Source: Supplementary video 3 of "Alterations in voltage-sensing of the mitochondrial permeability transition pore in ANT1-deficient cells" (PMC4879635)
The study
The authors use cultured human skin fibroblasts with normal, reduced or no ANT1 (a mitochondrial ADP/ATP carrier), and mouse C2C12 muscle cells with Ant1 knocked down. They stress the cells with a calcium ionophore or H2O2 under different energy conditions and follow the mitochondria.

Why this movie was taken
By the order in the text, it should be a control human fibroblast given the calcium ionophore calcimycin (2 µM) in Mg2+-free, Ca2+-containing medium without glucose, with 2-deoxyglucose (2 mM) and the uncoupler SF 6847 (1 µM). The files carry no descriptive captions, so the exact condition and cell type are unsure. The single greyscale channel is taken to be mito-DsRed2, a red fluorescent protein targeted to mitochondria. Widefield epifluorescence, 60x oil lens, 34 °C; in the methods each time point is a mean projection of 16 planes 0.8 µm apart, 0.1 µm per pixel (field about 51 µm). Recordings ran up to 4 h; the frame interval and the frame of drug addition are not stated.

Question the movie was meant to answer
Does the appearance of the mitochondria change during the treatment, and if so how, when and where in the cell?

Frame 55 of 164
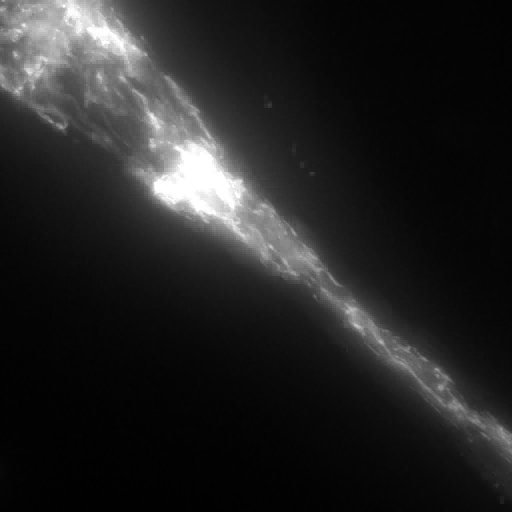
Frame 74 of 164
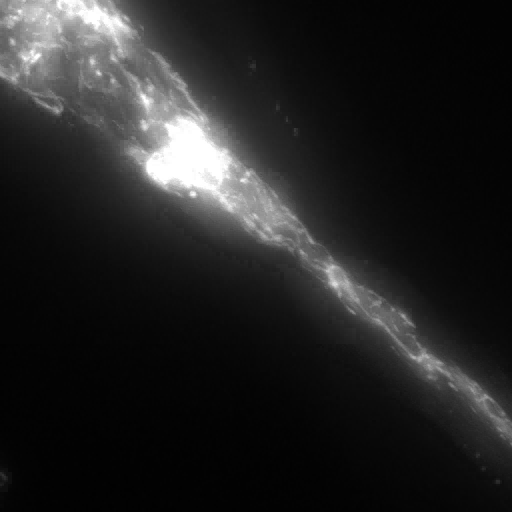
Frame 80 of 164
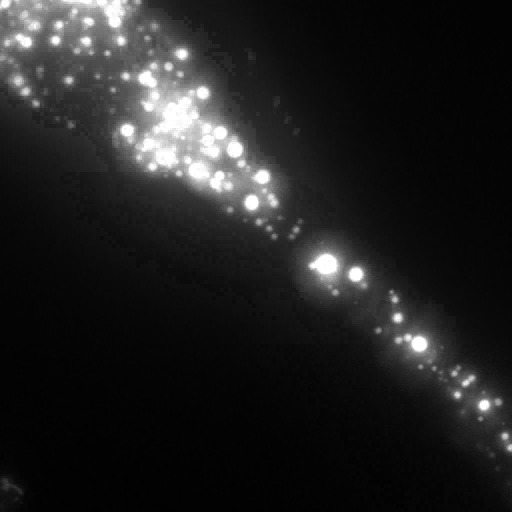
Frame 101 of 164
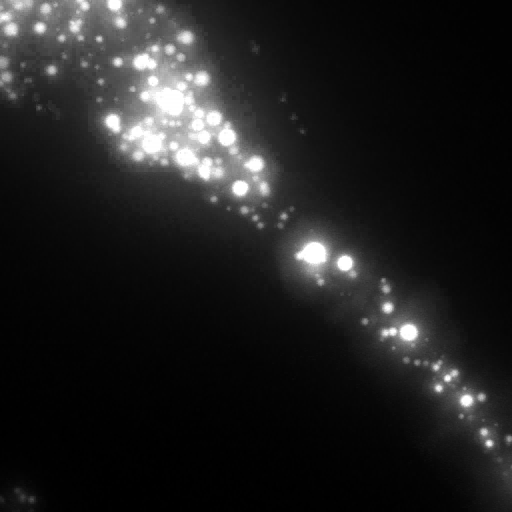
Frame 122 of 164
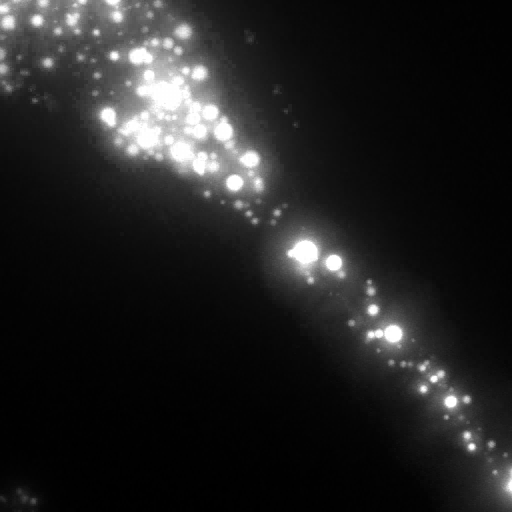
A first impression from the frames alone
Mitochondrial material drains into a few large spheres, leaving stretches of process almost empty. Frames: at frame 75 threads run almost without a break through the neck and near process. At frame 80 the same stretch holds one very large sphere, a second large one and a few dim beads, separated by micrometre-scale gaps with almost no mito-DsRed2. Inference: fission and rounding in place should leave closely spaced bodies along the old tracks. The gaps and size inequality suggest that matrix flowed or retracted along continuous tubules, or that bunched threads merged, within about five frames. The spheres also saturate where the threads were grey. Pure water entry should dilute the matrix protein, although a sphere's greater depth, saturation and display scaling could offset this. Swelling alone therefore looks incomplete; long-range recoil or coalescence may matter as much.

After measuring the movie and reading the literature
Mitochondrial contents gather into large spheres, leaving gaps
In one stressed cell, as thread-like mitochondria turned into balls, part of their fluorescent signal shifted along the cell process into places that were already slightly brighter, leaving micrometre-long stretches almost empty; what drives this was not tested.

First, what could not be tested: raw stacks, photoactivation, membrane continuity and volume. Cause and mechanism therefore stay inferred, and the counts are small: one process here and one thread in video 2.

In this fibroblast the threads in the process are stable apart from drift until about frame 74. Bright knots appear at 75, faint threads still bridge the future gaps at 76, separate bodies exist at 77 and round spheres by 79-80. Stretches without thread or bead signal are absent at 70-74, and the longest measure 2.0 um at 77 and 2.7 um at 80, perhaps lengthened by filtering. The reader's observation is real.

Does signal move, or does each piece swell where it lies? After drift correction, two of two sphere windows gain share (0.281 to 0.384; 0.133 to 0.184) and three of three gaps lose it, while total changes by 3%. Mean displacement is 0.66 um, against 0.02-0.07 um in earlier pairs. But most of the signal at the largest spheres was already there, so 'drains' is too strong.

Video 2 has a nearly isolated thread, unsaturated until it breaks. Between frames 108-111 and 120-123 its tip rises from 0.48 to 0.59 of the segment and the connected shaft falls from 0.36 to 0.26, total within 5%. Rounding follows at 131-133. Against this, the shift then stalls and the total rises to frame 130; a coarser window gives the tip only a 7% absolute gain; and a second bulb is inconclusive because its segment leaves the frame. Video 1 looks similar by eye but weaker. Videos 5 and 6 do not resolve it.

The best explanation is axial shortening or matrix transfer into thick spots and ends, then rounding, with some local merging. I cannot tell internal flow from retraction of the whole tubule. In-place swelling alone fits poorly; swelling as a contributor is untested, and sphere brightness is no evidence either way.

The paper shows thread-to-ball images (Fig. 1D, 5A,B) and the abrupt thinness-ratio fall, read as swelling and pore opening. The nearest known work is uncoupled mitochondria shortening as one part balloons, without fission (PMC5762872); Ca2+-linked pearling is reviewed, and phototoxic pearling is a caution. What remains new is a small measurement in two fibroblasts, so I rate this a new case of a known kind. An early shift before scored pore opening rests on one thread.

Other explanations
1. Swelling and fission strictly in place: against, share shifts in 2 of 2 measured places; for, most sphere signal was local and many beads stay near former tracks. About 12% as sole cause. Swelling as a contributor is untested.
2. Whole-tubule retraction without internal flow: for, the video 2 thread tip moves inward as its bulb grows, and uncoupled mitochondria are reported to shorten. About 40%; not separable from flow here.
3. Merging of bunched neighbours: for, one two-lobed body at frames 76-77 becomes one sphere by 79. The isolated video 2 thread does not need it. About 30% as a substantial contributor here; fusion is not shown.
4. Shrinkage of the whole process: against, profile nearly constant at frames 64-73 and both flanks lose signal. About 5%.
5. Display, saturation, focus or codec artefact: against, total near constant and gaps empty as spheres grow. Focus cannot be excluded without the stacks, and total does change after 78 here and after 124 in video 2. About 5%.
6. Phototoxic pearling of red-labelled fibroblast mitochondria: no unexposed control. About 10% as a contributor.

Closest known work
Nearest, opened in passages: PMC5762872. CCCP-treated MEF/HeLa mitochondria shorten along the long axis as an end or middle part expands like a balloon, without fission or fusion, also in Drp1-knockout cells. Same: tubule shortens into a bulb, uncoupler context. Differs: indented spheroids, no typical matrix swelling, no Ca2+ ionophore. Left as new: only the measured loss of signal share from stretches between spheres in two ionophore-treated fibroblasts.
PMC13627768 (opened in passages, review): Ca2+-linked, tension-driven pearling; usually reversible and semi-periodic, whereas this is terminal and unequal.
PMC11853634 (opened in passages): phototoxic pearl-necklace in fibroblasts with red dyes and restricted fission.
PMC5472732 and PMC10998583: search result openings only (inner-compartment constriction; force-driven thin-tail fission).
PMC4879635: source, opened.

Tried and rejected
A home-made thinness ratio was dominated by codec keyframe effects in several movies (drop positions recur at 16, 34, 52, 106) and was not used. Transverse widths in video 2 (thread 3.9-6.0 px, spheres 2.9-5.4 px FWHM) gave no sign of large diameter gain, but blur and clipping prevent a volume estimate, so swelling is neither shown nor excluded. Frames after 78 were dropped because totals fall. The first video 2 profile was noisy and coarse; the repeat used frame averages and narrower windows chosen after seeing the pictures, and gives a stronger effect. The reader's argument that saturated spheres cannot be diluted was rejected: depth, projection and clipping make brightness uninformative.

